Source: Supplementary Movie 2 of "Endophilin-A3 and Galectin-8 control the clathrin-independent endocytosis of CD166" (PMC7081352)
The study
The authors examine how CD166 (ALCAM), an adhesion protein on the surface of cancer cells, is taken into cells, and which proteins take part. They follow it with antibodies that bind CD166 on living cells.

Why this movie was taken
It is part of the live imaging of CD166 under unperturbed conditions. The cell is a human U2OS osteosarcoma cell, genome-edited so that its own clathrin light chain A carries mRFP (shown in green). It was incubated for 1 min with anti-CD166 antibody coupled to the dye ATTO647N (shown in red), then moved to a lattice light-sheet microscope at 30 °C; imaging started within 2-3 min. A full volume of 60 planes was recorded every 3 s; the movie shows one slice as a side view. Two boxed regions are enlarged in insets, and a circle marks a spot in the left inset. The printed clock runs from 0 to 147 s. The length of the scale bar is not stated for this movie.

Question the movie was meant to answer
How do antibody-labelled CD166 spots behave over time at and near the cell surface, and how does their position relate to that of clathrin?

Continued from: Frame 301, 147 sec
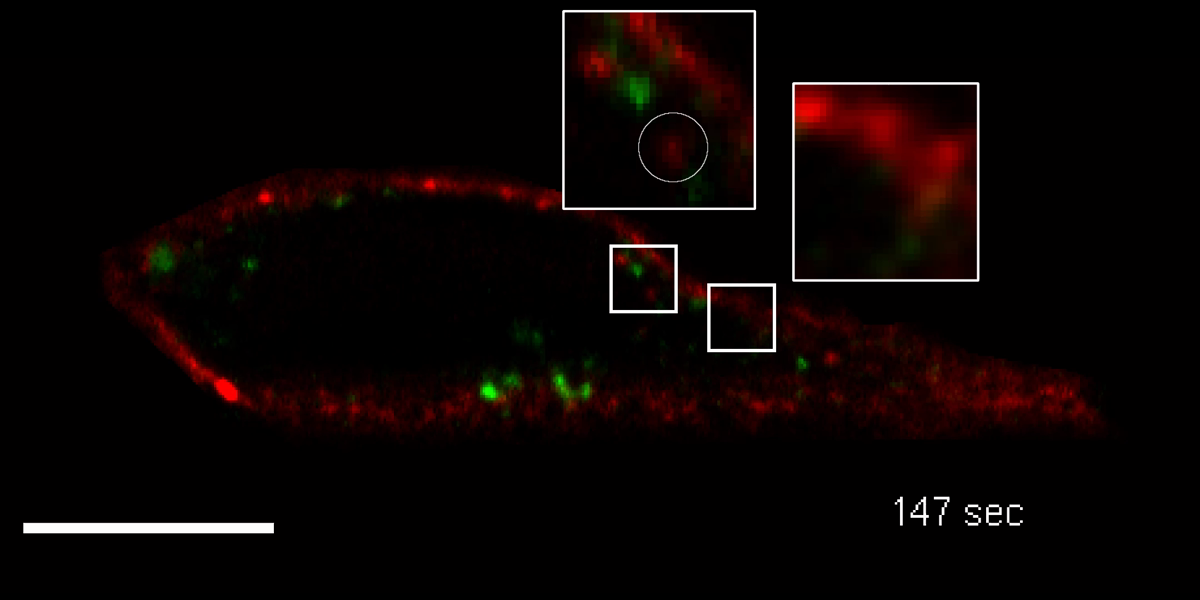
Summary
CD166 is an adhesion protein spread over this osteosarcoma cell's plasma membrane. Uptake requires the membrane to bend inward and be cut, either under a clathrin coat or by other machinery. Most labelled CD166 stayed at the surface for the whole 147 s, while its patches clustered, spread and folded within seconds.

The first circled spot was already present just inside the rim at 0 s, so its formation was not recorded. It blurred into the rim, stood out as a bud or short tubule by 24 s, and until 66 s repeatedly stretched toward the membrane and recoiled, as if tethered. After 66 s it stayed apart, ending about one spot width farther from the cell's edge, with no visible coat.

A second spot, in the right-hand region, emerged at 60-63 s and moved about one spot width deeper by 90 s. Clathrin reached it at 90-93 s and stayed with it as both faded from view at 126-129 s. Elsewhere, clathrin spots on the membrane, including one above the nucleus, held their place for about 45 s, as coated pits would. Deeper clumps were probably endosomes or Golgi membranes.

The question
The movie answers partly: CD166 spots behaved in two ways. Most surface spots are transient clusters or folds that rejoin the layer. The first circled spot separated (66-147 s) with clathrin beside it at times, as at 45 s, but never on it, which supports clathrin-independent uptake. The second carried clathrin for over 30 s (93-129 s), which supports a coated pit, though contact with a clathrin-bearing endosome remains possible. The study's own legend calls these clathrin-negative and clathrin-positive uptake events. Its companion 3D movie of similarly treated cells marks only about one CD166 spot in twenty as strongly clathrin-positive at a given moment; these are spots in general, not proven uptake events. One slice every 3 s does not resolve scission, a very small coat or delivery to an endosome, and clathrin's signal fell by over 40%, probably bleaching, which weakens late absences.

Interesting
First, the repeated stretch and recoil of the first spot suggests a flexible neck awaiting scission, perhaps pulled by actin or motors. I am moderately sure; a free vesicle jostling near the rim could look similar. Other work finds that endophilin-A3 mediates clathrin-independent CD166 uptake and proposes that kinesins pull the nascent carriers (PMC12457278); neither is labelled here. Imaging endophilin-A3 in faster volumes, with inhibitors of actin or microtubules, would test this.

Second, clathrin joined the second spot only after the bud had formed, and partly to one side. This may be late or partial coat assembly, or contact with an endosome. Confidence is low. Imaging AP-2, which marks surface pits, alongside an early-endosome marker would separate them.

Third, the intense CD166 spot near the right-hand region slid toward the cell's thin end, mostly in the first 60-80 s, then slowed, edged deeper and lost half its brightness after about 100 s. The first circled spot slid the same way over the same early period, while the intense spot near the blunt end stayed put. Local cortical flow or transport could do this; confidence is low. Tracking whole volumes with labelled actin, and using single-binding-site Fab fragments to exclude antibody cross-linking, would help.

